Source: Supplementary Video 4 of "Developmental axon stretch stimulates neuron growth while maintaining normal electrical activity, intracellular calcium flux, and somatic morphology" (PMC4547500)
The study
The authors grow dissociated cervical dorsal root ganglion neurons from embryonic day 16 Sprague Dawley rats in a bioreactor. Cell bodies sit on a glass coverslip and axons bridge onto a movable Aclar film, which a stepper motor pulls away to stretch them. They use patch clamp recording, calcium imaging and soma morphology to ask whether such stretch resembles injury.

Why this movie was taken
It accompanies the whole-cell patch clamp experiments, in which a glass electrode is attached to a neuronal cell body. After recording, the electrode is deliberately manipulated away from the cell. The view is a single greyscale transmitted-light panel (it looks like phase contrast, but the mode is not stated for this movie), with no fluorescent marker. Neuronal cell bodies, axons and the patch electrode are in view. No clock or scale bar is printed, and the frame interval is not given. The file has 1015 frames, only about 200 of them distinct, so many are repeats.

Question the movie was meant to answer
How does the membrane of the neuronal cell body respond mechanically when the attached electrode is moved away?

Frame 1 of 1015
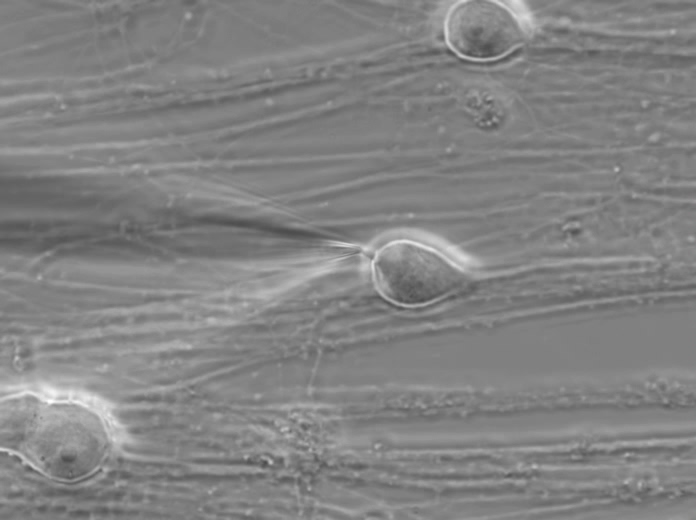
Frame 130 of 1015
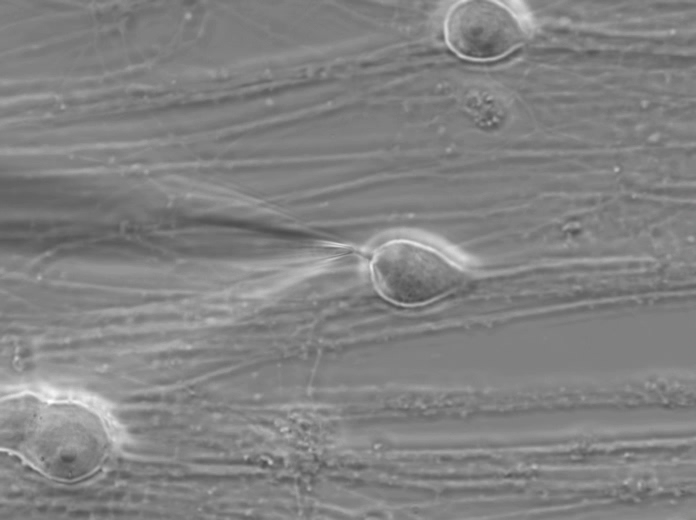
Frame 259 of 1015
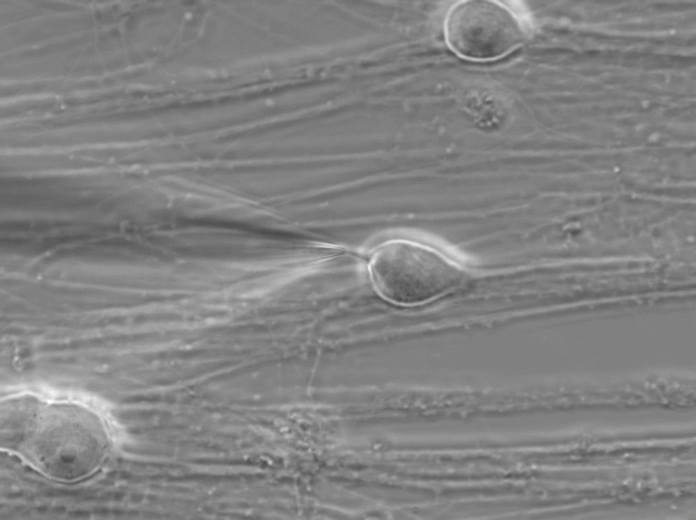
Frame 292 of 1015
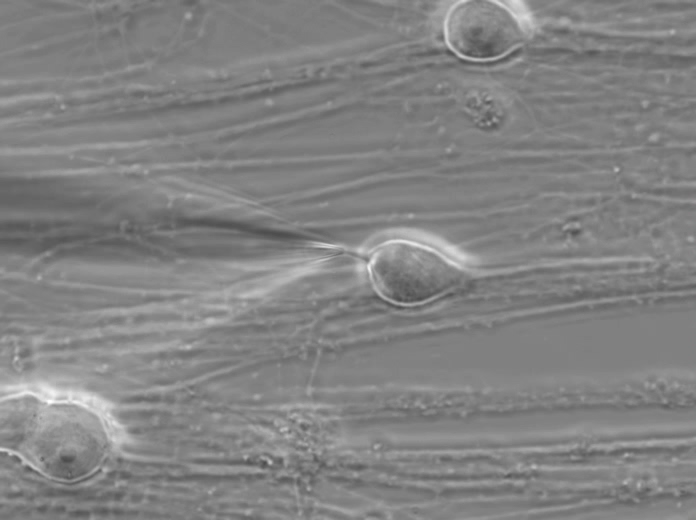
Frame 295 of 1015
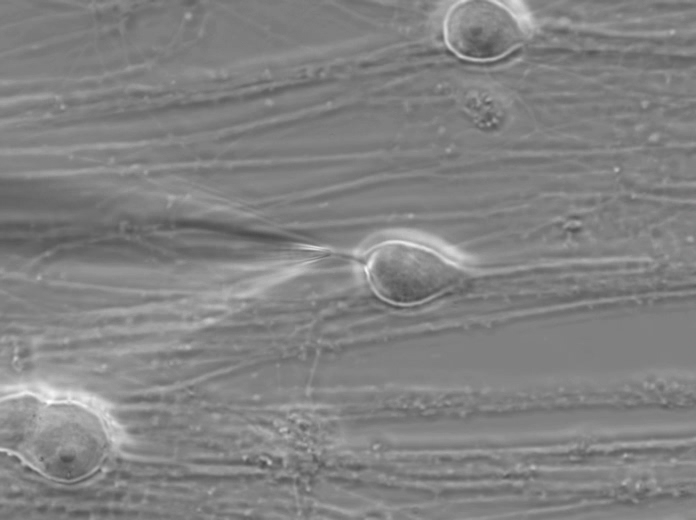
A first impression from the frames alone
The soma surface draws out into a continuous strand longer than the cell body and does not break or unseal. The frames show a short nub at frame 1 becoming a strand of about 1.4 soma lengths by frame 1012, joined to glass and soma throughout, while the soma stays plump and smooth. A bilayer is known to stretch only a few percent in area, so inference says surface was recruited from folds, lipid flow or other reserves. The adhesion to glass outlasts the whole pull, and no rupture limit is reached. This answers the movie's question, so it is partly expected; the size of the reserve and the intact seal are the surprising parts.

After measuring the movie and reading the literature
Patched neuron draws out a thin membrane strand
In one rat sensory neuron, backing the glass recording electrode away drew out a thin strand that still joined glass and cell at about 1.4 cell-lengths when the clip ended; the source paper already reports this and says the strand later let go.

This is one neuron, pulled once. Whether the electrical seal survived, and whether the strand is bare membrane, cannot be tested from this movie.

What is seen is clear. As the electrode backs away from a rat sensory neuron, a short nub becomes a long thin strand, from about 15 to 138 px, or 0.16 to 1.45 soma lengths. The far part is faint. One early contrast test missed it and the next searched more widely for the strand than for its controls. With equal search, the strand is dark along its whole length in 45 of 45 frames from 663 on, and stronger than the best of four control lines in all 45. Background lines also look unbroken in 65 of 180 cases, so motion is the better evidence: the strand pivots when the tip is lifted and appears on pixels that were blank before, while the line beneath it stays still. Video 1, the same field and apparently the same cell before the pull, shows no strand. Two jumps in the clip hide part of the pull.

The best explanation is a membrane tether with a wider neck at the soma. This is inferred. Tethers are known from neuronal cell bodies, with a radius of 78 nm in mouse cortical neurons. Load-bearing is uncertain: late in the pull the soma moves 2.0 px while axonsR and other cells move 0.3 px or less, but over the whole movie its steps follow the tip only weakly (0.37), as do those of nearby axons, which may be recoiling after stretch.

The first reader was struck by the size of the membrane reserve. A 0.2 um tube of this length needs under 2% of the soma's surface, and the visible neck width throughout gives about 10% (pixel size assumed). A plump, unchanged soma is thus expected, and its outline shows no loss. A large reserve is not shown.

The source paper already reports the event: the membrane stretched 50 um 'before disconnecting'. The final strand is 44-55 um at plausible pixel sizes, so the clip seems to end near the break. The absence of a rupture limit belongs to the clip, not to the experiment. The paper's other two cells stretched in real time left their electrodes at 5-18% axon strain, so firm adhesion should not be generalised. Figures 2, 4 and 5 do not show the strand.

The observation is real, ordinary in kind and already in print.

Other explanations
(1) Pre-existing neurite or axon, about 4%: against, the strand pivots while the bright line near y=270 stays put, and Video 1 shows none at the site. (2) Debris, matrix or glial sheet stuck to the glass, about 6%: against, it meets the soma rim in a smooth cone at the patch; not excluded without a dye. (3) Broken strand with ends close together, about 2%: no gap in 45 frames; a gap below resolution, or a break and re-join during the two unfilmed jumps, would be missed. (4) Pipette shadow or background line, under 1%: the motion test argues against it, though background lines can also look unbroken (65 of 180). Soma translation is not a rival for the strand: it accounts for about 9-10 of 136 px of tip travel. Its cause is open: pull through the strand, axon recoil after stretch, or both.

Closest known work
Nearest: the source, PMC4547500 (opened), reports the same event, length and later disconnection. What is left as new is descriptive: a length curve, a continuity test and a surface estimate in one cell. Nearest outside it: PMC3701085 (opened by passages), tethers pulled by optical tweezers from mouse central neurons including cell bodies; cortical cell-body radius 78 nm, force 16 pN, F-actin and tubulin inside tethers from ganglionic eminence neurons. Same kind of structure; bead rather than patch pipette, different neuron type, no comparable length read. PMC9887938 (opened by passages): tethers from Xenopus retinal axons and fibroblasts; axon, not soma. PMC8230032 (opened by passages): review of neutrophil tethers, about 200 nm thick and up to about 20 um, fed from membrane reservoirs. PMC8832490 and PMC11580022: search openings only; motor-pulled lipid nanotubes tens of um long, and membrane tension spread at a neuronal terminal.

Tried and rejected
Hand-set straight lines could not separate the distal half from controls. The fit in a check gave the strand a wider search than the controls; replaced by a check with equal search. 'Unbroken dark line' as a criterion alone: rejected, since 65 of 180 control lines meet it. 'Soma is dragged by the strand': downgraded, since correlation with tip steps is only 0.37 and nearby axons are similar. In the coarse map of a check a block below the soma moved as much as the soma, but it may include the soma rim; away from the rim the fascicle moved 2.5-2.9 px. Thinning with length: not claimed, width is near resolution. Soma volume loss: outline scatter is far above the predicted <1%. Video 1 to Video 4 registration gave no single consistent shift, so the identity of the cell rests on the matching field by eye. Literature searches found no DRG patch-pipette tether paper; a weak negative, as only titles and abstracts are searched.

